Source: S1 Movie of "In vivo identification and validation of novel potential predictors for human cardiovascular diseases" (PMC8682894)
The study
The authors use CRISPR/Cas9 to target medaka fish (Oryzias latipes) counterparts of human genes linked to heart traits in genome-wide association studies, and test whether heart function changes in the embryos, mostly directly in the injected generation (F0, "crispants").

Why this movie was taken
It allows the heartbeat to be compared between injected F0 embryos and mutants bred to homozygosity. The target is scn4ab, the medaka gene matched by sequence search to human SCN5A. Three live embryos at 5 days post fertilization are shown side by side, labelled in the frames: left, mock control injected with GFP mRNA only; middle, scn4ab F0 crispant; right, scn4ab F2 homozygous mutant. Imaging is bright field on a stereomicroscope; no fluorescent marker is shown, and GFP mRNA served only as an injection tracer. Frame interval, playback speed, temperature during filming and scale are not stated, and no clock or scale bar is printed.

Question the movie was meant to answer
How does the heart beat in scn4ab F0 crispants and in homozygous F2 mutants, compared with each other and with the mock control?

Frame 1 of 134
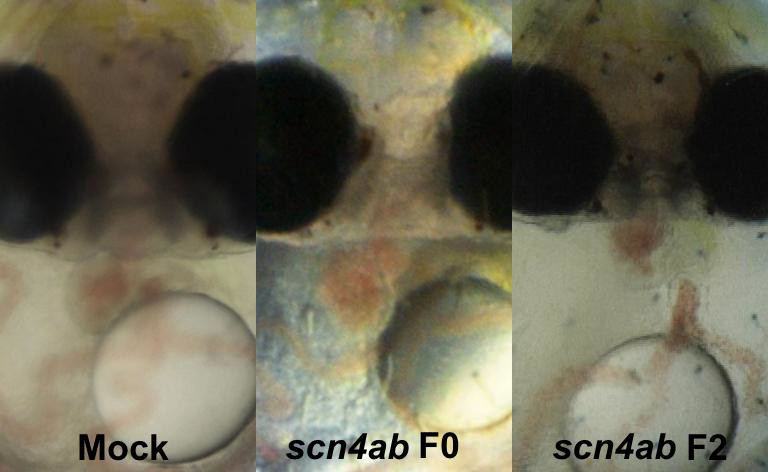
The embryonic medaka heart lies under the head and over the yolk, and the unstained haemoglobin in its blood gives the contrast here. Yolk veins drain into the sinus venosus, then blood passes through atrium, ventricle and bulbus arteriosus to the gill arches. Pacemaker cells at the inflow start each beat. Excitation spreads between cardiomyocytes, pauses at the atrioventricular canal, then triggers the ventricle. In human myocardium, SCN5A's sodium channel drives the rapid upstroke that carries this wave. In zebrafish, scn4ab helps encode the sodium channel NaV1.4, studied mainly in skeletal muscle (PMC12021243), so a cardiac role in medaka is what the experiment must show. If the gene serves the heart, its loss could slow or block conduction, or disturb chamber growth. F0 crispants are usually mosaic, whereas the F2 fish should carry the mutation in every cell.

All three embryos have formed hearts and made red blood cells, and blood fills their yolk vessels. The mock heart holds two neighbouring blood-filled regions, probably its chambers, just behind the eyes. The F0 heart holds most of its blood in one broad pool, probably a full ventricle beside a nearly empty atrium. In the F2 homozygote, a small blood-filled chamber near the head is separated by a pale gap from a dense column of blood at the venous inlet. The gap may be an emptied atrium, or a stretched, poorly filled heart. A single frame cannot separate beat phase from defect, nor show rhythm.

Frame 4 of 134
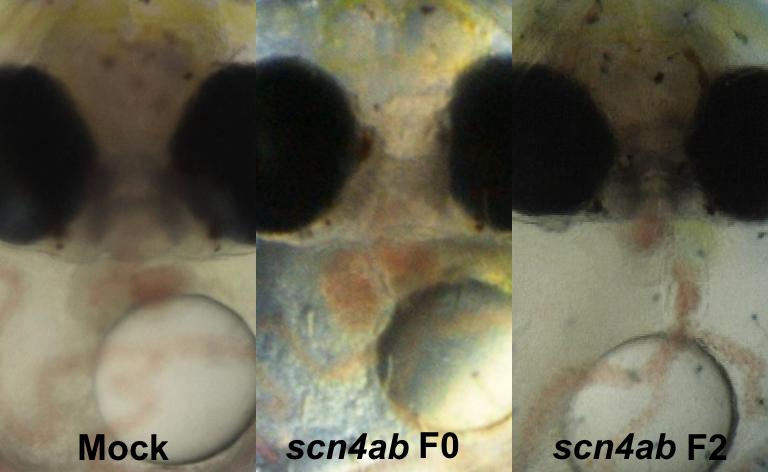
The mock and F2 ventricles eject while the F0 ventricle holds its blood. The mock shows the handoff clearly. Its ventricle pales as blood appears in the outflow at the base of the head, and the atrium beside it fills steadily. This means excitation has already crossed the atrioventricular canal and the ventricular muscle is shortening.

The F0 atrium fills beside a ventricle that stays broad and almost equally dense from frame 1 to frame 4. Its atrium had probably just emptied when the movie began, so this ventricle is either waiting to answer that load or skipping it. A slow start to its contraction is also possible.

The F2 ventricle shrinks to a small remnant at its head end, so the homozygous heart can contract. Blood packed at the inlet, probably in a drawn-out sinus venosus, then leaves the yolk veins and advances into the pale gap, which fits an emptied atrium about to fill. Rate and atrioventricular coupling need further beats.

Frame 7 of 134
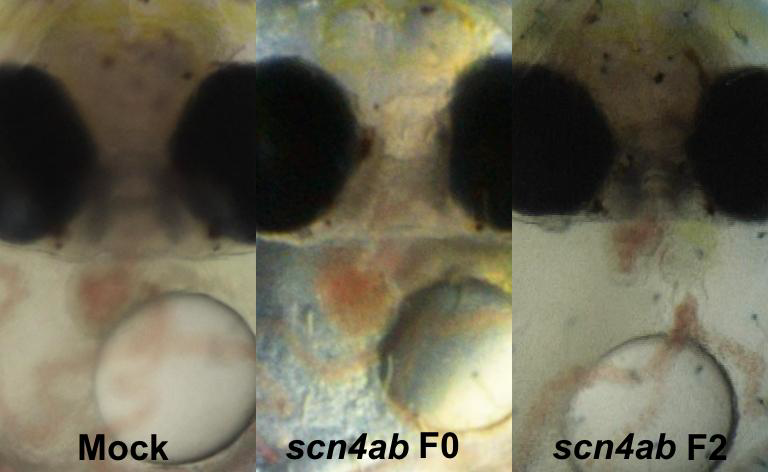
All three hearts move into the atrial half of the beat: the atrium contracts and pushes its blood through the atrioventricular canal into the ventricle. In the mock the transfer is quick and nearly complete at frame 5, with the atrium pale and the ventricle compact and full almost at once.

The F0 atrium stays full to frame 6, then empties into a ventricle that has held its blood since the movie began. That ventricle has therefore probably received two atrial loads without ejecting between them, an early sign of a skipped beat. Its lag behind the mock means nothing in itself, because the embryos beat independently.

The F2 heart works as a series of pumps. Its ventricle first finishes emptying to a faint trace. The inlet column meanwhile splits, and one small bolus crosses the atrium and spreads into the ventricle by frame 7 while new blood packs the inlet. The column therefore probably lies in the sinus venosus, with the atrium ahead of it. The small bolus suggests a narrow, poorly filled atrium, though stretching and viewing angle remain confounded. Whether each ventricle now answers will test atrioventricular conduction.

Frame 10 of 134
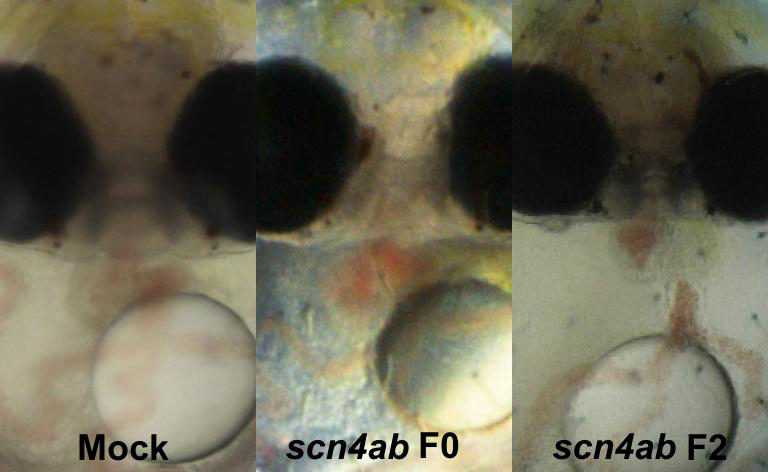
The mock and F0 ventricles answer the latest atrial contraction, whereas the F2 ventricle still holds its blood. In the mock, the ventricle pales promptly, blood appears at the outflow under the head, and the atrium beside it refills. Its excitation has therefore crossed the atrioventricular canal again.

The F0 ventricle, dense after its new load, begins to shrink about two frames later, and blood gathers again in the atrium beside it. The lag resembles the mock's, so this impulse crossed the canal without obvious delay. The earlier load, held through the opening frames, had no visible response, so conduction may fail on some beats and succeed on others. The blood still in the ventricle shows a contraction caught midway, not necessarily a weak one.

The F2 bolus gathers into a compact ventricular pool without visible ejection, while inlet blood creeps back toward the atrium. Slow atrioventricular conduction, a missed ventricular beat or simply a slower heart could explain this. The key test is whether this ventricle contracts before another atrial bolus arrives.

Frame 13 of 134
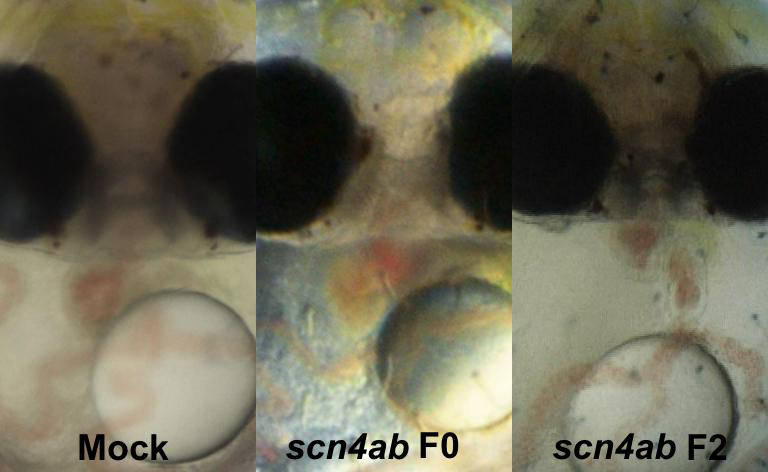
The mock heart begins another cycle while both scn4ab hearts are still finishing or holding the previous one. In the mock, the atrium packs with blood and then empties almost at once into the relaxed ventricle, which becomes compact and full. Atrial emptyings seven frames apart, with one ejection between them, are consistent with regular one-to-one conduction.

The F0 ventricle fades until little blood remains, so its conducted beat ejects well. Blood is now dense in the region beside it toward the head, probably the refilled atrium overlapped by the outflow that has just received the ejected blood. By frame 13 the cleared ventricle is widening again as the next atrial load starts to enter.

In the F2 heart, the inlet blood pinches off from the yolk veins and advances as a narrow bolus into the atrium, while the ventricular pool persists almost unchanged. The next load is therefore arriving before any clear ventricular ejection. That favours a delayed or missed ventricular beat, probably impaired atrioventricular conduction, though a weak or very brief contraction could be overlooked.

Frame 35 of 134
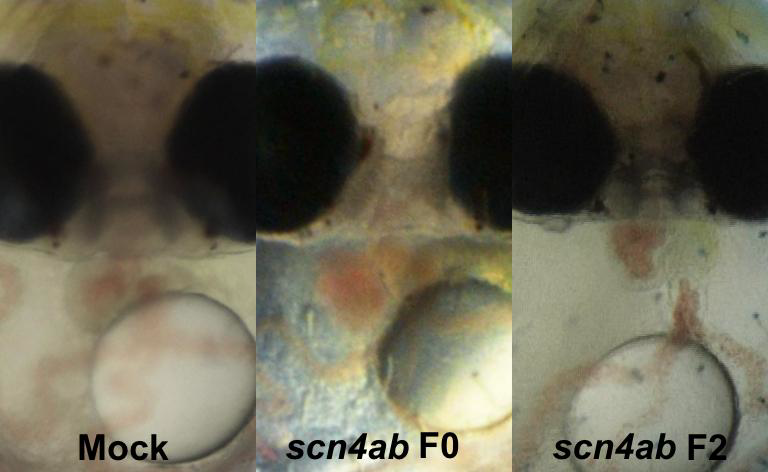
Both scn4ab hearts now behave as if only every second atrial impulse reaches the ventricle, a pattern resembling two-to-one atrioventricular block. The mock ventricle still fills and ejects in alternation with its atrium, about every six to seven frames.

The F0 atrium empties into a pale, contracted ventricle, refills and empties again about six frames later, yet the ventricle stays full between these pushes. Only after the second load does it eject, in frames 22 to 25, and the whole sequence then repeats. The latest second load has just left it dense, and ejection is starting.

The F2 ventricle likewise takes a second bolus near frame 15, holds both for about four frames, then ejects to a faint trace by frame 23. It has since taken two more boluses without ejecting between them and is now enlarged, strengthening the missed-beat reading. The shared pattern supports a common effect of scn4ab loss. Reduced sodium current probably leaves alternate impulses too weak to excite the ventricle, or they find its muscle still refractory. Without electrical recording, an excited ventricle that fails to contract remains possible.

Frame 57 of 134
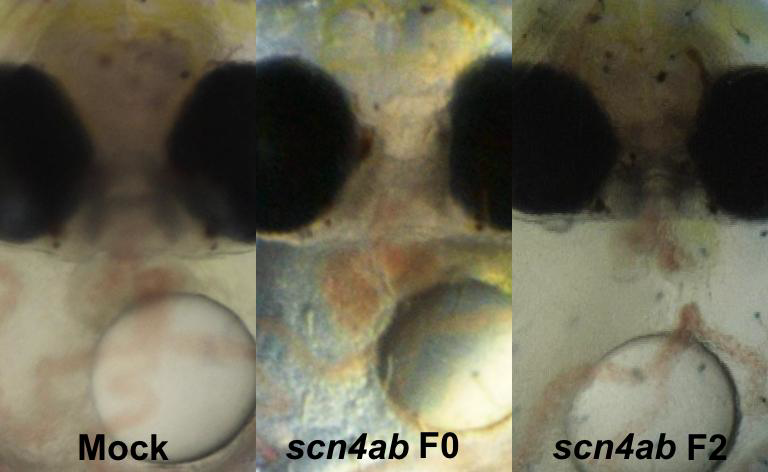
The two scn4ab hearts keep their two-to-one pattern, so the dropped beats look like a stable rhythm rather than a passing lapse. The mock heart still alternates atrium and ventricle about every six to seven frames.

In F0, the atrium empties into a ventricle already holding blood, the ventricle then ejects once while the atrium refills, and the next atrial load arrives and is held. The whole pattern repeats in about thirteen frames, so the atrium keeps the mock's pace while the ventricle beats at half of it.

The F2 ventricle adds a second bolus to its retained pool and swells. About four frames later it starts to shrink, and it is nearly empty as the next bolus crosses the atrium. Its muscle can therefore eject when it is activated. Its boluses come about eight to nine frames apart, suggesting a slower pacemaker too, though filming temperature is unknown.

Such regular skipping favours failed conduction or a still-refractory ventricle over random weak contraction. In zebrafish breakdance mutants, loss of the ERG potassium channel prolongs repolarization and gives two-to-one block (PMC3504466), so rhythm alone does not identify the current.

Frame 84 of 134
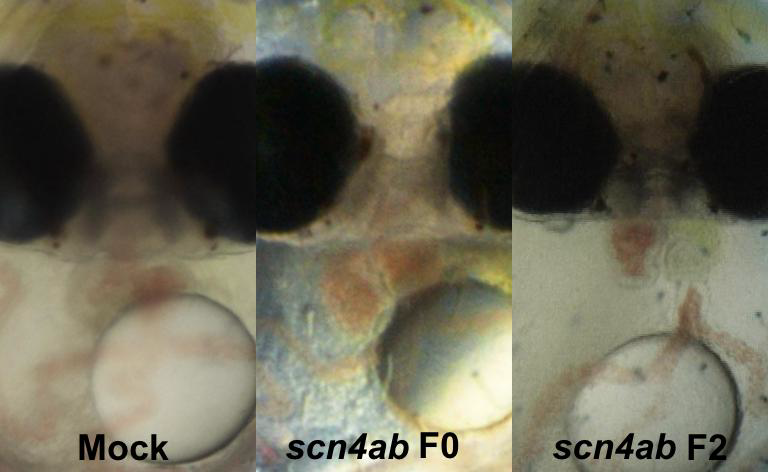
The two-to-one pattern persists in both scn4ab hearts with no sign of recovery or worsening, so the block looks like a settled state. The mock still passes each atrial contraction to its ventricle every six to seven frames.

The F0 atrium empties into an already loaded ventricle, the ventricle shrinks once as the atrium refills, and the next load is held again, as now. Whole-ventricle skipping despite probable mosaicism suggests that enough edited cells can impair a shared conduction path.

The F2 ventricle takes a second bolus near frame 66, empties in frames 70 to 74, and then receives two more boluses about eight to nine frames apart without visible ejection between them. The latest leaves the ventricle dense and swollen beside a collapsed atrium. Pacemaker and atrium therefore work, and failure lies downstream.

The blocked load reaches the F2 ventricle about five frames after its last ejection began, against about four in the mock, if all panels share a time base. The slow atrium thus gives this ventricle little extra recovery, because the ejection itself comes late. Weak atrioventricular excitation and prolonged refractoriness both remain possible.

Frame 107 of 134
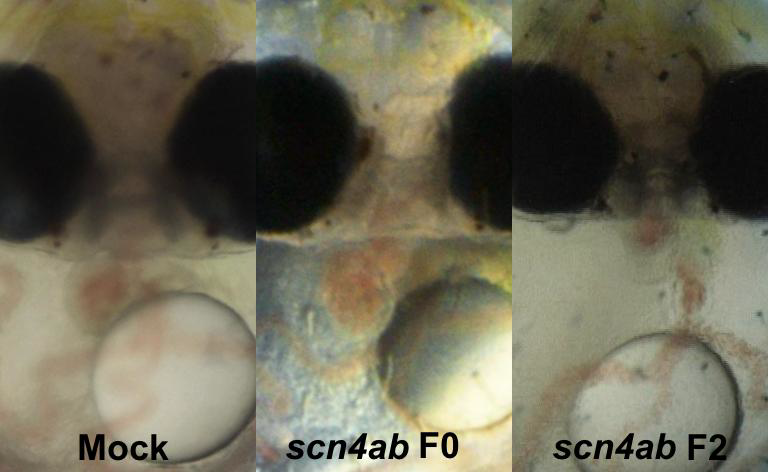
The two-to-one pattern holds in both scn4ab hearts, and the F2 heart's conducted beats also come later than the others'. The mock atrium empties, and its ventricle starts to eject about two to three frames later, as the atrium refills.

The F0 atrium empties into a held ventricle. Its ventricle then ejects about as promptly as the mock's, and the next atrial load, arriving now, refills it.

The F2 atrium passes its second bolus into the ventricle near frame 100, and the ventricle stays broad and full for about four frames. It then shrinks, and only a small remnant is left as the next bolus leaves the inlet. The longer wait fits slow atrioventricular conduction, as expected if reduced sodium current weakens each cell's upstroke. However, the F2 atrium is also slow: the wait is about 45% of its atrial interval, against about 39% in the mock, so general slowing could explain much of it. Prolonged ventricular refractoriness remains open. A ventricular escape beat is also possible, though its regular timing after the second bolus argues for a conducted one. With one embryo each, F2 severity is only suggestive.

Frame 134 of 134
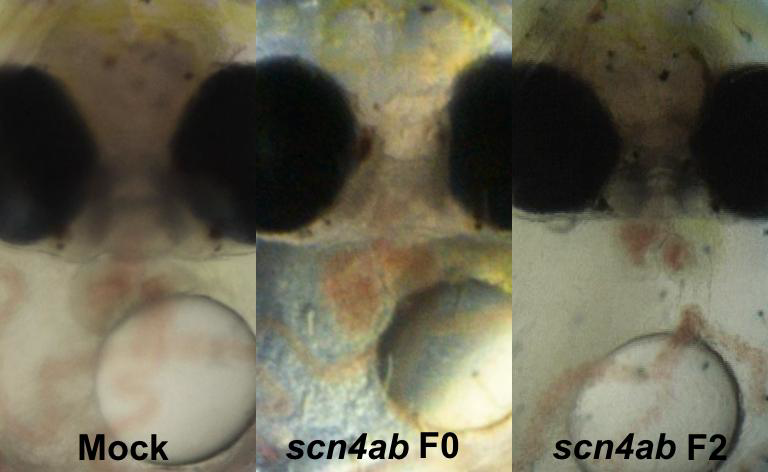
Both scn4ab hearts end the movie still in two-to-one block, while the mock ventricle answers each atrial load about every six to seven frames. The F0 atrium loads an already filled ventricle, which ejects once as the atrium refills; the next load is now being held.

The F2 ventricle is dense and full near frame 119, starts to shrink about three frames after its second load, and is nearly empty as the next bolus crosses the atrium. It receives that bolus and keeps it while another enters the atrium about nine frames later. Ejection again follows the second load and never the first. This fixed timing argues further against an independent escape rhythm and favours conduction that fails on alternate beats.

The F0 crispant thus reproduces the homozygote's block, supporting scn4ab loss as its cause. The F2 embryo adds a slower atrial rate, somewhat later ejection and a drawn-out inflow. In zebrafish, morpholino knockdown of the SCN5A-related genes scn5Laa or scn5Lab also disturbs heart development, whereas blocking the channel does not prevent normal tube formation (PMC3504466). Abnormal growth may therefore contribute here. Single embryos and unrecorded currents leave severity and mechanism provisional.

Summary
The medaka heart pumps in series: the sinus venosus fills the atrium, the atrium loads the ventricle, and the ventricle ejects toward the gills. Each beat depends on excitation crossing the atrioventricular canal. No clock is printed, so times are in frames.

The mock ventricle answers every atrial contraction, about every 6.6 frames throughout. The F0 atrium keeps the same pace, but its ventricle holds one load, receives a second and ejects once. This cycle repeats every 13.2 frames, ten times without drift, and is already under way when the movie opens.

The F2 sinus venosus and atrium pass small boluses about every 8.6 frames, and the ventricle ejects every 17.2. It holds two loads (frames 15–18, 33–35, 84), then ejects (frames 19–23, 53–57, 105–107). Ejection starts about four frames after the second load, against two to three in the mock and F0. Both scn4ab hearts thus show a stable pattern resembling two-to-one atrioventricular block. Reduced sodium current, weakening conduction, is the probable cause, but it was not measured. Delayed repolarization can give the same rhythm: the hERG blocker terfenadine induces two-to-one block in some medaka embryos (PMC7005164).

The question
In both scn4ab hearts, the ventricle beats once per two atrial contractions, whereas the mock keeps one-to-one coupling. The F0 crispant therefore reproduces the homozygote's main rhythm defect. The F2 heart differs in its slower atrial rate, somewhat later ejection and drawn-out inflow.

The movie answers the rhythm comparison clearly for these three embryos. Frames 1–26 establish the skipping, and frames 27–134 show it persists on every cycle. It answers severity and mechanism only partly: each group has one embryo, absolute rates are unknown, a shared time base is assumed, and excitation was not recorded. Failed conduction and prolonged ventricular refractoriness cannot be separated from blood movement alone.

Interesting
1. The F2 atrium beats more slowly than the other two. Sodium channel loss may also slow the pacemaker or block impulses leaving it; temperature or playback could explain it too, and could lengthen the ejection delay with it. Confidence is moderate to low. Timed, temperature-controlled calcium or voltage imaging of the sinus venosus, atrium and ventricle in many siblings would test this.

2. The F2 heart looks drawn out, with its inlet far from the small ventricle (frames 1, 7, 134). Sodium channel loss may disturb chamber growth or looping, or poor pumping may remodel the heart; viewing angle and magnification also matter. Confidence is low to moderate. Three-dimensional imaging of a cardiomyocyte reporter before and after block begins would separate these causes.

3. Two atrial loads collect before each mutant ventricle ejects, yet blood still reaches the yolk vessels. Extra filling may raise stroke volume and partly offset the halved ventricular rate. The double filling is fairly certain; compensation is a guess. Measuring ventricular volumes and red cell flow, with and without pacing, would test it.

